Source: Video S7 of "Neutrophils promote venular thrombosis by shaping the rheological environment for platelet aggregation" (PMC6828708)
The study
The authors film clot formation in small vessels of the mouse cremaster muscle, with and without inflammation, and use microfluidic channels and flow simulations to ask whether cells stuck to the vessel wall affect platelets physically.

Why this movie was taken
To separate physical effects of surface shape from neutrophil-specific molecular interactions. A PDMS channel (40 x 40 µm cross-section) carries randomly placed PDMS bumps, 8 µm wide and 8 µm high, standing in for adherent neutrophils; no neutrophil-specific label is described. Heparinized mouse blood is perfused; for high-resolution time-lapse the methods state 10-fold dilution in PBS. The stated shear rate is 1500 per second. Single panel: grey is the transmitted-light view, with bumps labelled 'PDMS microbumps'; red is taken to be the platelet label (anti-GPIbβ, DyLight 649). The clock runs from 01:00 to 15:00, read as min:s. No scale bar or flow arrow is visible in the frames checked; bump width gives scale.

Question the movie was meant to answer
Do platelets interact with the bumps or the flat wall under flow, and if so where, when and how?

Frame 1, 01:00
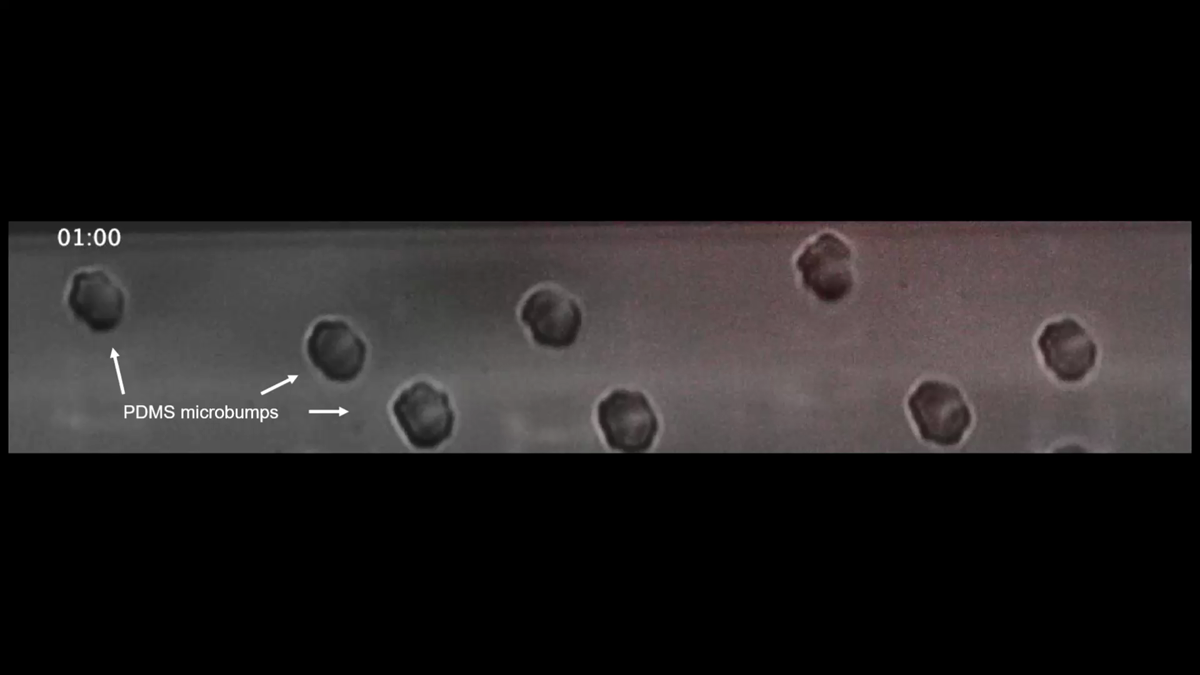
Platelets in flowing, heparinized mouse blood are about to be tested against a wall whose only neutrophil-like feature is its shape. The bumps are the size of adherent neutrophils but offer no PSGL-1 or Mac-1 for platelets to bind, and the channel has no endothelium. Platelet capture near 1500 per second is known to depend on GPIb binding von Willebrand factor, followed by firmer integrin αIIbβ3 adhesion. Here those ligands would probably be plasma proteins adsorbed onto the PDMS. Heparin restrains thrombin, so fibrin should contribute little, and 10-fold dilution, if used here, thins the platelet supply and weakens the red-cell crowding that pushes platelets toward walls.

A bump filling a fifth of the channel height should speed flow over its top and flanks and leave slower pockets just upstream and downstream. The experiment asks whether that disturbance alone makes platelets settle, and where.

At one minute, platelets have formed no recognizable deposit: the bumps and the flat wall between them carry no discrete label. The faint, diffuse signal over part of the channel could be background, unbound antibody or platelets blurred by flow. Because anti-GPIbβ marks resting and activated platelets alike, later signal will report platelet presence rather than activation.

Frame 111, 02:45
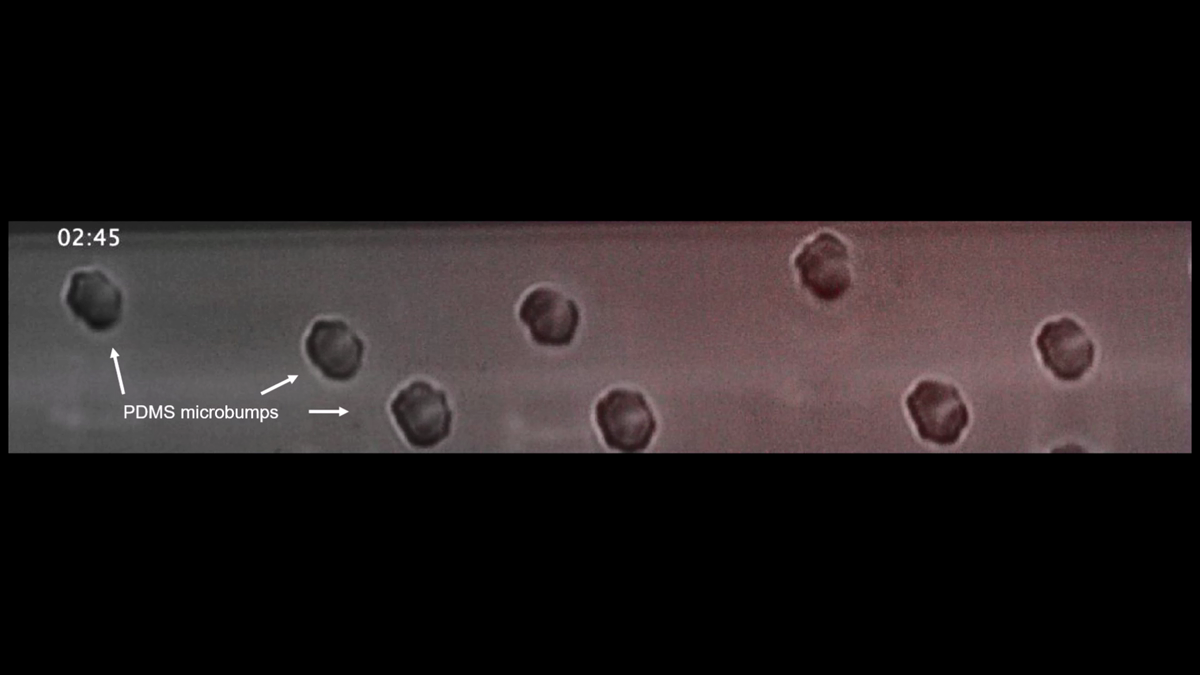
Platelets are still passing without lasting capture: by 02:45 neither the bumps, their upstream and downstream faces, nor the flat wall holds a discrete labelled deposit. The diffuse signal flips abruptly between a lower and a higher level from one image to the next, dropping at 01:48, briefly returning at 02:00 and 02:11, and standing high again at 02:45, over bumps and open channel alike. Adherent platelets should remain as fixed, growing spots, and labelled blood should not switch between two levels, so these jumps most likely come from illumination or display. A slower drift between jumps could include some change in the passing label.

At about 1500 per second, a platelet travelling 1 µm from a flat wall moves at roughly 1.5 mm/s and passes a bump's width in about 5 ms, leaving little time for GPIb to engage adsorbed von Willebrand factor. Ligand may still be sparse, or contacts too brief to hold. Bump shape has therefore not produced visible, stable adhesion in these first minutes, though images about 3 s apart could miss fleeting contacts.

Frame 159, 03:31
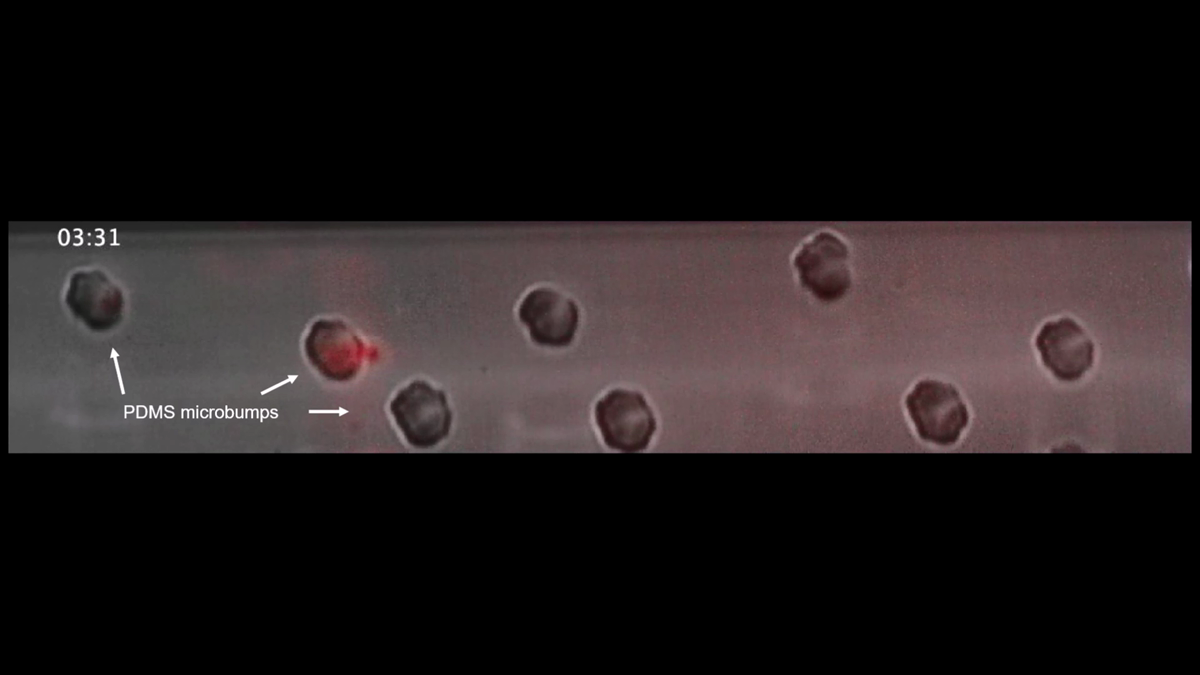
Platelets have now made their first lasting contacts, and these are on bumps rather than the flat wall. A small dark body sits against one edge of the first labelled bump at 02:51; by 02:54 a dark spot lies on the opposite flank, and platelet label marks that spot from 02:57 and stays, faintly. The body and the patch may be the same platelets, caught as they passed over the bump. Between 03:11 and 03:14 a larger deposit, several platelets' worth, appears on the neighbouring bump and soon projects past its edge on the same side. Arrival within one image, about 3 s, suggests capture of a small aggregate or a burst of recruitment, rather than slow one-by-one growth.

By 03:31 the projecting tip has shifted about 2 µm around the bump while the label over its face has weakened. Platelets are probably anchored at one end and swinging or sliding in the local flow, with some perhaps lost, out of focus or bleaching. The shared side would fit a sheltered downstream pocket, but flow direction is not visible. Most bumps remain bare, so shape alone does not guarantee capture; local adsorbed von Willebrand factor or chance encounters may also matter.

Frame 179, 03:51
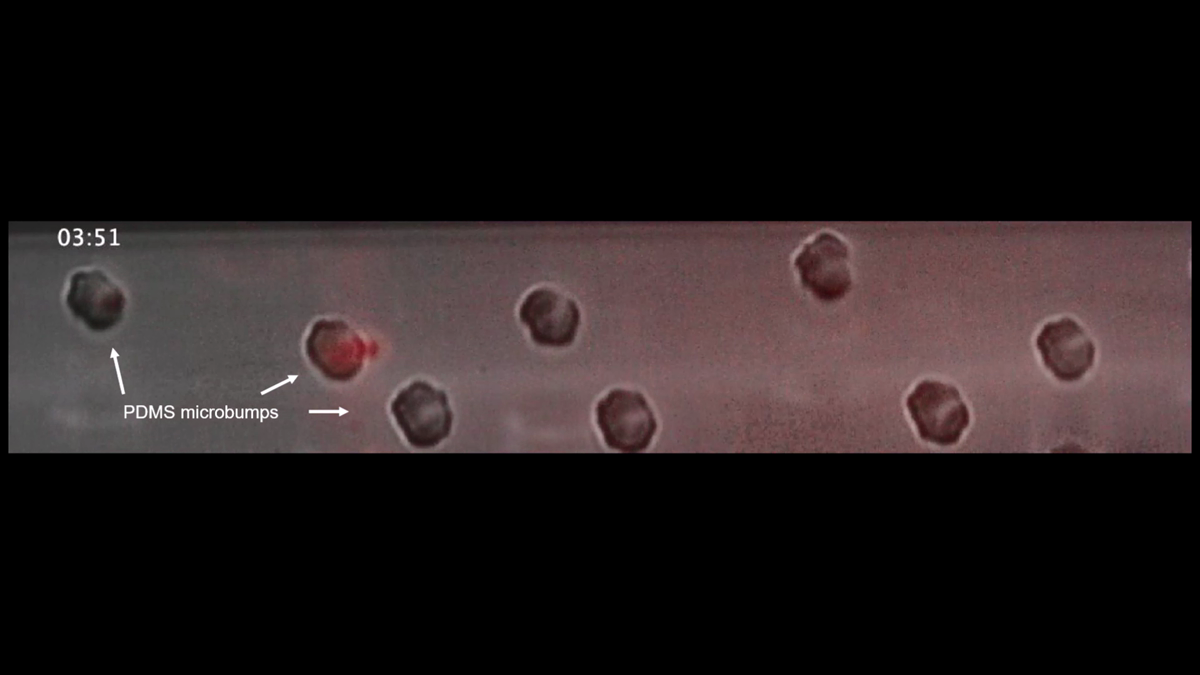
The captured platelets are now holding rather than recruiting. Through 03:51 the deposit keeps its place on the second labelled bump, with its tip still projecting past the same flank, and the earlier shifting has slowed to about half a micrometre. The first bump's faint patch also persists. The channel-wide label jumps up and down together, so these swings are not platelet gain or loss; beneath them the deposit only dims smoothly.

Blood is still moving: a dark streak, probably a passing blood cell blurred along the channel, appears between these bumps at 03:37 and is gone seconds later. It gives the flow axis but not its direction.

At this shear, drag on a wall-bound platelet should be tens of piconewtons, and GPIb–von Willebrand factor bonds are known to be short-lived, holding longest near 25 pN (PMC5021522). Holding for over 30 s therefore suggests many bonds, probably with αIIbβ3 engaged, or shelter beside the bump. Without further recruitment, platelet supply or secondary activation may be limiting.

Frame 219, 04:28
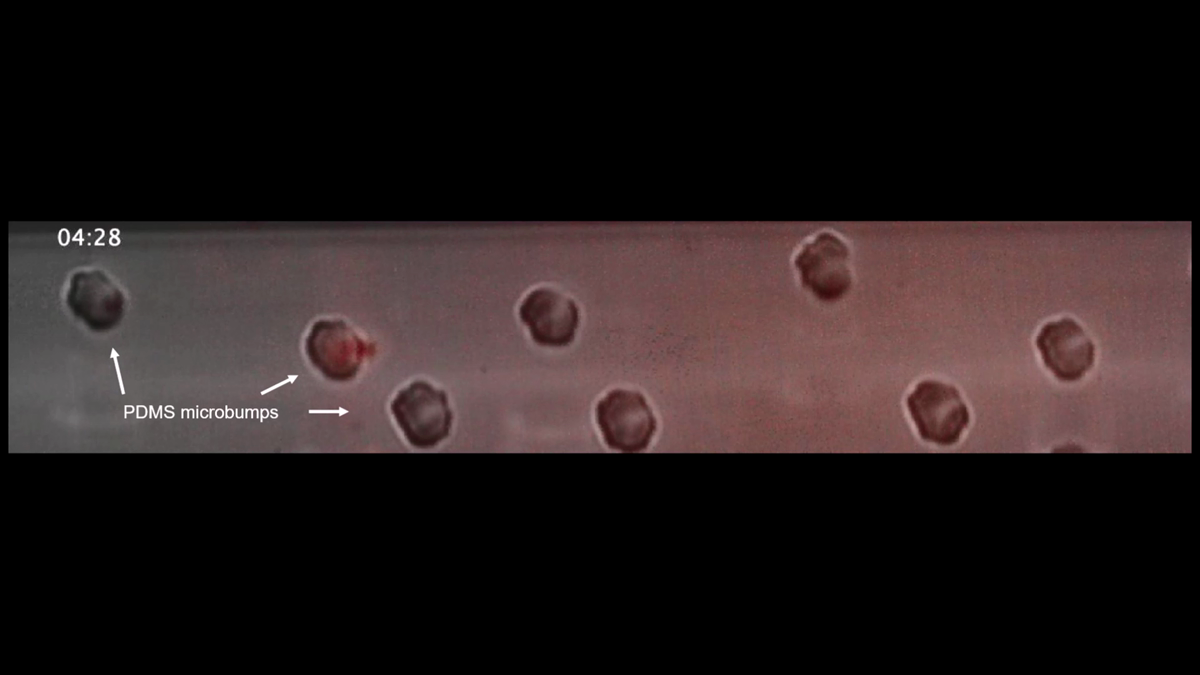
The platelets on the second labelled bump remain attached, while their label fades without any new arrival. The fading is smooth from capture onward and continues from 04:03 to 04:28, over the face as well as at the tip, yet the tip's dark body stays fixed beyond the flank. The faint patch on the first bump fades at a similar rate, falling by about two-thirds in 90–110 s in both. The diffuse signal over the other bumps holds or rises meanwhile, so a channel-wide dip does not explain this. Two separate deposits fading together while one visibly keeps its shape points to bleaching of bound antibody that is not replenished by fresh platelets, although loss of a few weakly held platelets cannot be excluded.

The tip has now held for over a minute, which favours firm, multi-bond anchorage, plausibly through αIIbβ3. Yet it has not become a visible site of further recruitment, as might be expected if ADP or thromboxane were activating passing platelets; dilution and flow would wash such signals away. Brief dark smears at 03:57, gone by 04:03, are probably blurred blood cells, so flow continues. The flat wall and other bumps still hold no discrete deposit.

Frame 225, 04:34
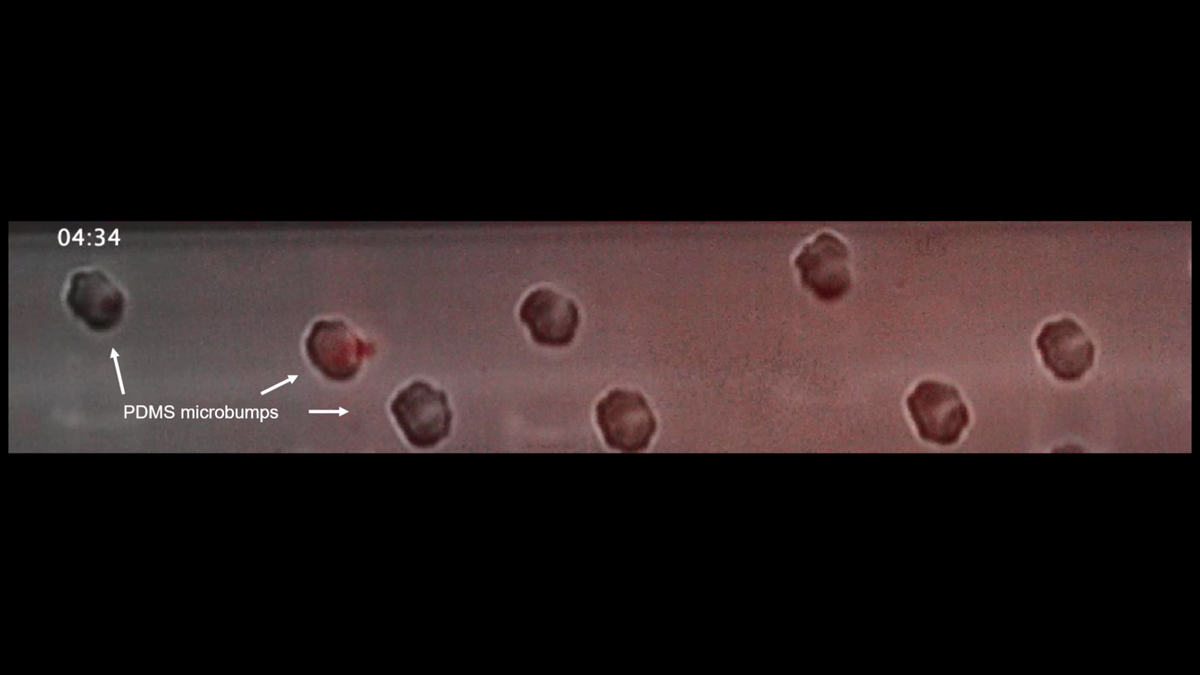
The attached platelets are simply holding, with no visible gain or loss between 04:28 and 04:34. The tip on the second labelled bump keeps its place beyond the flank. Label over that bump's face strengthens at 04:31 and falls back by 04:34, in step with the whole channel. Real capture and release would not be expected to brighten bare bumps and open channel together, so this is another of the abrupt jumps in illumination or display.

The same swing brings out the first bump's patch at its original flank position, and it remains faintly visible at 04:34, so its platelets are probably still attached despite their fading label. Two small deposits on the same side of neighbouring bumps remain compatible with a shared flow shelter, but the other bumps and flat wall still show no discrete deposit. Neither deposit is visibly recruiting more platelets.

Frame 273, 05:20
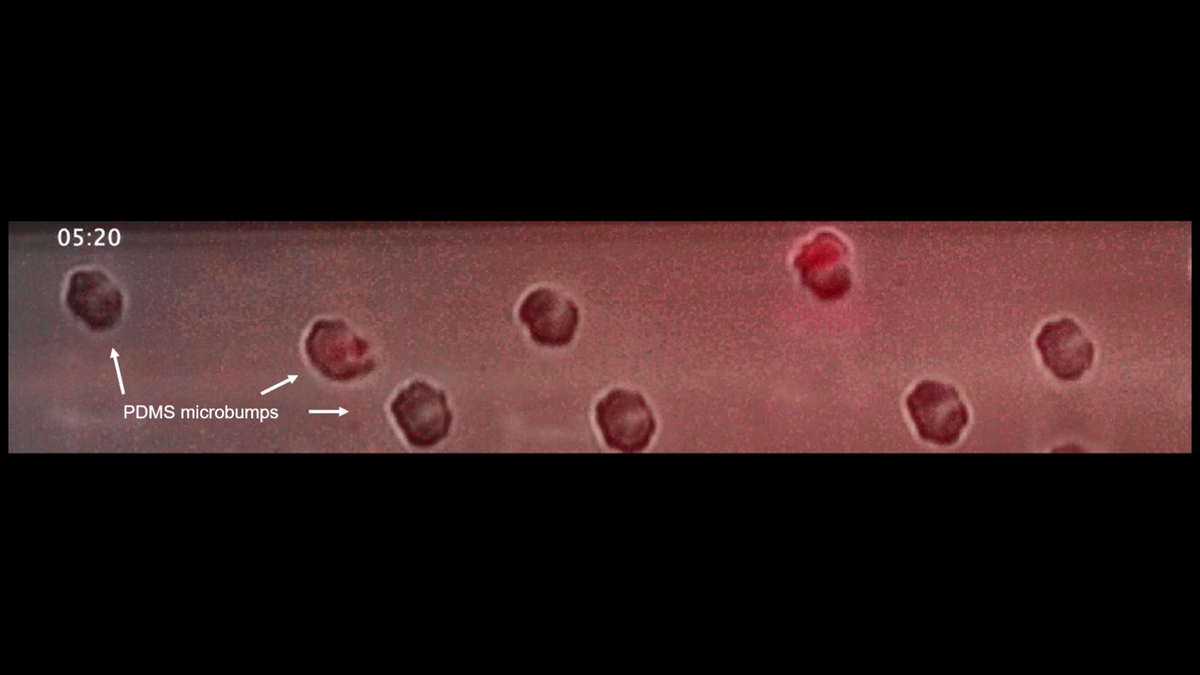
Platelets have now been captured on a third bump, the one nearest the channel's side wall, while an unlabelled body joins the older deposit. The new deposit is absent at 04:54, present by 04:57, and then keeps its place through 05:20. It covers roughly half the bump, and its label arrives within one image and then only fades, so a small aggregate or rapid burst again seems likelier than gradual recruitment. The diffuse glow on the bump's opposite side is probably its out-of-focus or refracted light, not platelets on the flat wall.

This deposit lies on the half facing the side wall, where flow in the narrow gap should be slower. It therefore weakens my earlier idea of one shared sheltered flank; local flow around each bump may matter more.

On the second labelled bump, the tip holds in place through 05:20, with label now faint. At 05:20 a dark crescent appears along the adjoining flank and projects a few micrometres past it, leaving a notch between crescent and tip. It carries almost no platelet label, so it is more likely a red cell lodged against the bump than platelets gained or displaced.

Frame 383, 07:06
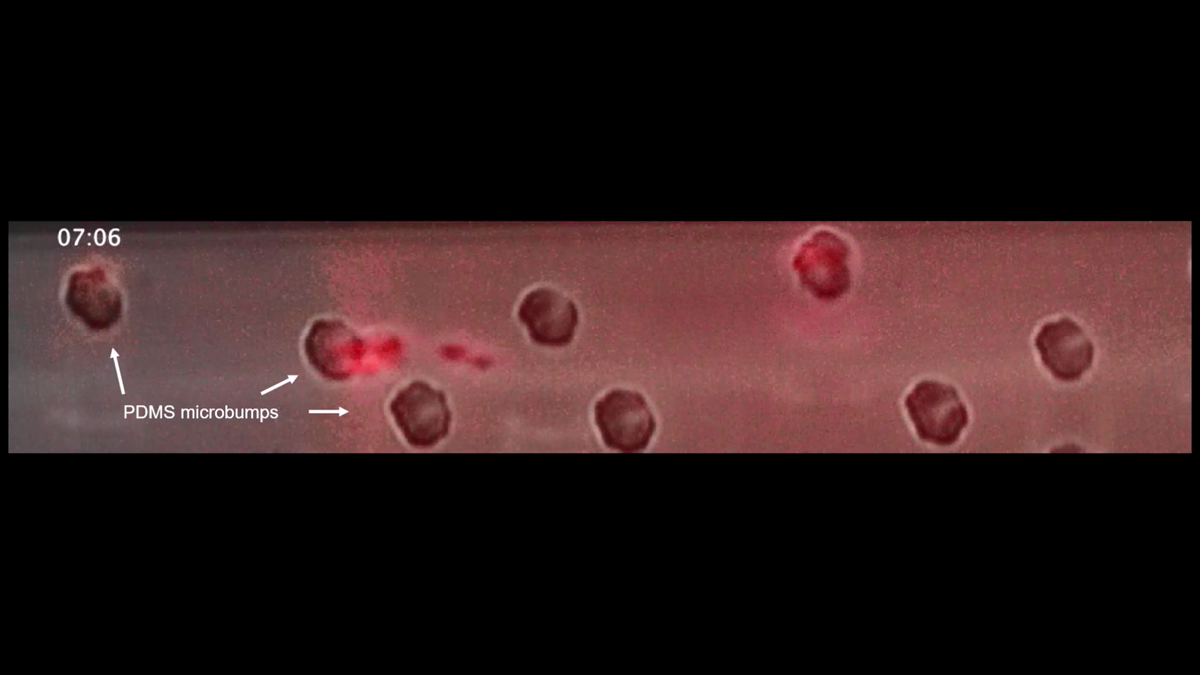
Platelets are now building a tail in the lee of the second labelled bump. The unlabelled crescent has left by 05:34 and only the old, faint tip remains at 05:37; a dark clump appears beside it at 05:40, and by 05:43 a strongly labelled mass fills the flank. Gain this fast makes an arriving aggregate likely. From 06:14 to 06:48 the mass stretches along the channel into a string of clumps. By 07:06 two small clumps lie beyond a gap, the farthest about 18 µm from the bump, while fresh label appears again at the bump end of the tail, so growth and stretching go on together. Drag pulling the aggregate out this way strongly suggests flow runs from bump to tail, making the pocket downstream.

Freely flowing clumps would cross the view in a fraction of a second. These compact ones are probably touching the wall or held by a tether too thin to see, such as platelet membrane or von Willebrand factor.

The side-wall bump's platelets also extend a small downstream clump at 06:28, gone by 06:48, and the first bump gains a patch facing the side wall by 06:14. In contrast to the earlier quiet minutes, deposits are now recruiting.

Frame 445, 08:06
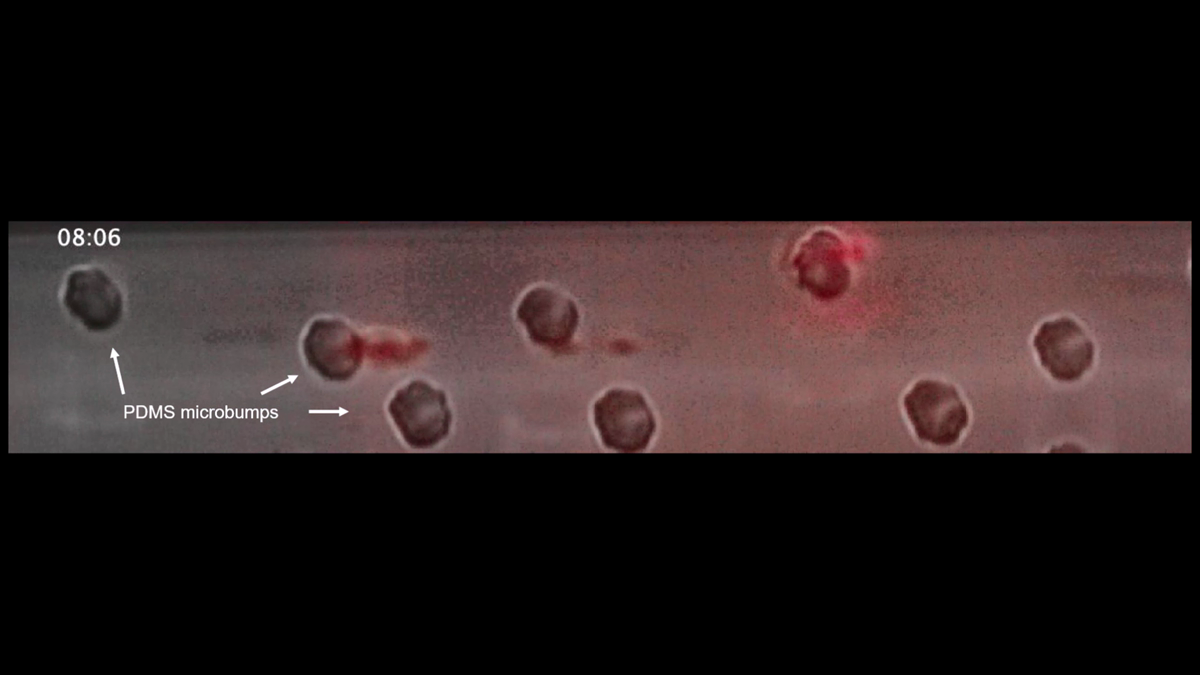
The platelets are now being drawn downstream faster than the deposits rebuild. From 07:06 to 07:51 the leading clump of the second labelled bump's tail creeps from about 18 to 31 µm beyond it, along the flank of the middle bump. That is roughly 0.3 µm/s in blood moving near a millimetre per second, so the clump is plainly restrained, by a stretching membrane or von Willebrand factor tether or by bonds to the wall that break and re-form.

The tail then breaks. At 07:51 a chain of clumps nearly joins the bump to the leaders; by 07:54 its outer part is gone, blurred label lies in the gap and a loose group sits just beyond the middle bump. A labelled mass streams from that lee at 07:57, and by 08:00 it has left. One clump about 36 µm out and one against the middle bump's flank are retained, although whether either is the original leader is uncertain. The remaining tail is narrower and about 8 µm long, still anchored in the lee.

The first bump's patch becomes a clump about 5 µm downstream by 07:14, holds until 07:54 and is lost by 08:06. The side-wall bump gains a downstream clump by 07:51. All three share one direction, firmly supporting the inferred flow and lee-side retention.

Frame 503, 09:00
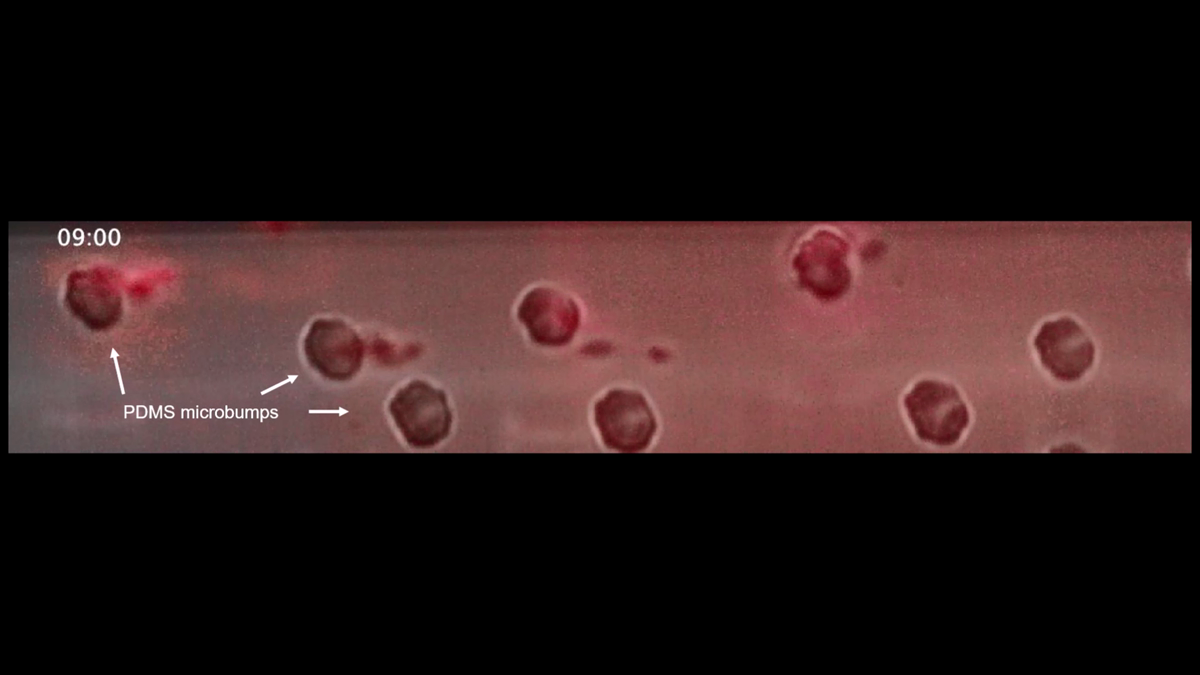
Platelets have now heavily colonised the first labelled bump. A small, weakly labelled clump returns to its downstream flank by 08:23. Between 08:31 and 08:43 strong label reaches its face and streams about 10 µm downstream, becoming two uneven strands by 09:00. This again suggests an arriving aggregate or recruitment burst. The next bump's lee side also gains lasting label from 08:23.

The two clumps beyond that bump advance together, staying about 8 µm apart; the leader gains roughly 8 µm by 08:43, then both draw back 1–2 µm by 09:00. Moving upstream against drag suggests elastic recoil, probably of a shared membrane or von Willebrand factor tether as flow dips; breaking and re-forming wall bonds alone explain it poorly. The anchor is unseen and could be either bump.

The side-wall bump's clump separates by about 3 µm. A deposit on the bare side wall by 08:31 shows capture is not exclusive to bumps, though it could be shed material.

